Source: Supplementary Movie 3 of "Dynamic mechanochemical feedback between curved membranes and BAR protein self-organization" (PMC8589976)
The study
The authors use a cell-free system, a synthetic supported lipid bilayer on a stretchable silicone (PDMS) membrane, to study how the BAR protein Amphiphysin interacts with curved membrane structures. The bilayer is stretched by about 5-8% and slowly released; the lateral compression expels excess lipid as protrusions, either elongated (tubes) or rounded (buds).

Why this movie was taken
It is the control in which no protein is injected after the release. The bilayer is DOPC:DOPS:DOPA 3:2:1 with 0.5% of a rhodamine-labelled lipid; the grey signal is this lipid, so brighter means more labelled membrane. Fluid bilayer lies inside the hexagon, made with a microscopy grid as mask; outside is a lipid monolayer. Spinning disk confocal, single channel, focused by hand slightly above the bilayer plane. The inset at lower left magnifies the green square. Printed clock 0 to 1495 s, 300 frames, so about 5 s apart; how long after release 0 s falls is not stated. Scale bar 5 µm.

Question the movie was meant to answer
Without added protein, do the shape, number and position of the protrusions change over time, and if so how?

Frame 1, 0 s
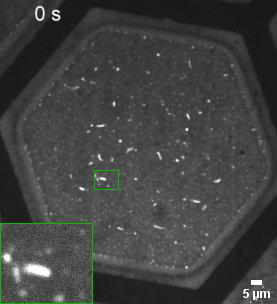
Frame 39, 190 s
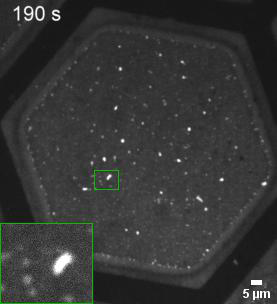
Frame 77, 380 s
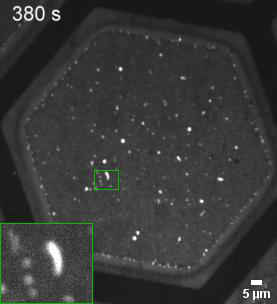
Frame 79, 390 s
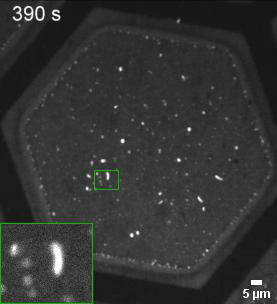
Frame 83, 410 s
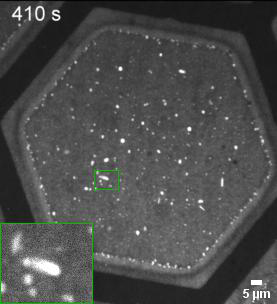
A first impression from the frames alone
Protrusion anchors are immobile in a bilayer described as fluid. Seen: most bright protrusions keep their sites to within about a micrometre for many minutes (about 54 of 60 from 600 to 1495 s by the notes), while their free parts swing within one frame. The spacings between the big anchored bodies also look unchanged. Established: a narrow neck in a fluid bilayer is a small inclusion and should diffuse laterally, so over 1000 s it could wander many micrometres. Inference: the necks are pinned, perhaps at adhesion defects, trapped water pockets or PDMS roughness, so the substrate would choose where excess lipid goes. The notes record stable position but treat it as expected of a tether. Being tethered to a fluid sheet does not by itself explain it.

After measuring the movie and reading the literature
Membrane protrusions stay fixed on a stretchable support
In one 25-minute movie, all 76 long-tracked protrusions on a lipid bilayer described as fluid stayed within a micrometre of their sites on the silicone for the last 15 minutes; why they are held (local pinning or strong friction) was not tested.

When this bilayer is stretched and released, excess lipid comes out as tubes and buds. The first reader noticed that they stay put although the bilayer is called fluid. The observation holds; its cause is not settled. The tests that would settle it (FRAP beside a protrusion, a surface map, a second release at the same place) cannot be run on these movies.

From 600 to 1495 s, 76 of 76 long tracks moved less than a micrometre net, median 0.08 µm. Spacings between the 15 brightest bodies changed by a median 0.09 µm. The movie was drift-corrected, since dust-like dark spots slide across it, but the PDMS pattern edge is fixed too. The test can fail: planted spots diffusing at 1e-4 µm²/s exceeded the real median.

Sites are mostly old: of 100 late sites, 95% were occupied at 450-600 s and 70% at 150-300 s, against 5-8% by chance. Three bodies that swung as tubes ended as buds within 0.6 µm of their most-covered pixel, though the neck itself is not resolved. In movie 1 the spot pattern shrinks with the hexagon (0.968 and 0.970; 83 of 101 matched), so sites are carried by the silicone.

Some results limit this. Of 116 looser tracks, 6 moved more than 1 µm. Between 12 and 25% of earlier sites are not found at the end. In movies 2 and 5, 6 of 56 and 2 of 49 tracks exceed 1 µm, probably swinging tubes. The median displacement curve still rises slowly, which strong friction would explain as well as pinning.

Interpretation: coupling to the substrate is well supported for this preparation; discrete pinning is plausible, and site selection is untested. How far a free neck should wander depends on friction values I had to assume.

The paper says buds 'became immobile' after 10-20 min, apparently the end of swinging, and the review file says plasma treatment was tuned for friction and may leave inhomogeneities. I did not find neck positions tracked in the text, Fig. 1 or the review passages; the supplementary figures were not available.

The nearest paper I opened shows lipids diffusing on PDMS while larger domains are pinned by roughness. What is left is the same behaviour for compression-made tubes and buds, with numbers: a new case of a known kind, of modest interest, because the necks Amphiphysin would meet in this system may be held by the support.

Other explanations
1. Uniform strong friction on a wide adhered foot, without special sites (about 40%). For: authors aimed for friction; a 0.5 µm foot at 1e8 Pa s/m gives D of about 5e-5 µm²/s (my estimate), about 10-fold above the late slope of 4e-6, so about 1e9 would fit; MSD still rises. Against: no rise from 640 to 850 s, but fewer tracks reach that lag.
2. Locally immobile bilayer or unfused liposomes stuck to the surface (about 12%). For: liposomes lie on the bilayer before stretch; the many small dots among the 76 tracks cannot be told from buds. Against: three bright bodies were swinging tubes that became buds in place; in movie 1 almost no spots are visible at full stretch and they appear on release; symmetric FRAP recovery is reported, though not beside protrusions and not seen by me.
3. Registration artefact or tracking bias (about 3% together). The movie was registered, but the pattern edge and internal spacings are fixed. Planted diffusers were detected; looser tracks gave 6 of 116 over 1 µm, none over 1.7 µm.

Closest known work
Nearest opened: PMC10413950, PDMS as a substrate for lipid bilayers. Same: lipids diffuse freely on plasma-treated PDMS while larger structures are pinned by its roughness. Differs: gel/fluid domains, not tubes or buds. Left as new: only that compression-expelled protrusions behave likewise, with numbers. It cites Stubbington, Arroyo and Staykova 2017 (Soft Matter, not opened): sliding is prohibited on partly hydrophilic PDMS but occurs on fully wetting PDMS.
PMC13217610 (opened): retracting bilamellar membrane on etched glass is caught at pinning points that set where tubes end. Differs: cooling, glass.
PMC5214066 (opened): lipid D about 1.4 µm²/s on oxidised PDMS; no protrusions.
PMC8517973 (opened): vesicles on DNA-cholesterol tethers do diffuse on a supported bilayer; a contrast without a continuous neck.
PMC4490354 (opened): stretch-induced reservoirs in cells; nothing on fixed sites in the passages searched.
Staykova 2013 PRL: cited in the review file, not found in PMC, not read.

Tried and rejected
Drift as cause of apparent motion or stillness: checked against the pattern edge. Repeated frames: none. A first tracking run gave no output, probably a timeout, and was replaced. The lower-right edge measure was unstable and discarded. Body centroid as anchor position in early frames: rejected because swinging moves it by about 1 µm; pixel occupancy used instead, which locates the body and not the neck. The MSD exponent as proof of confinement: rejected on review, because noise lowers it and the MSD still rises. Literature searches found no PMC paper tracking protrusion necks.

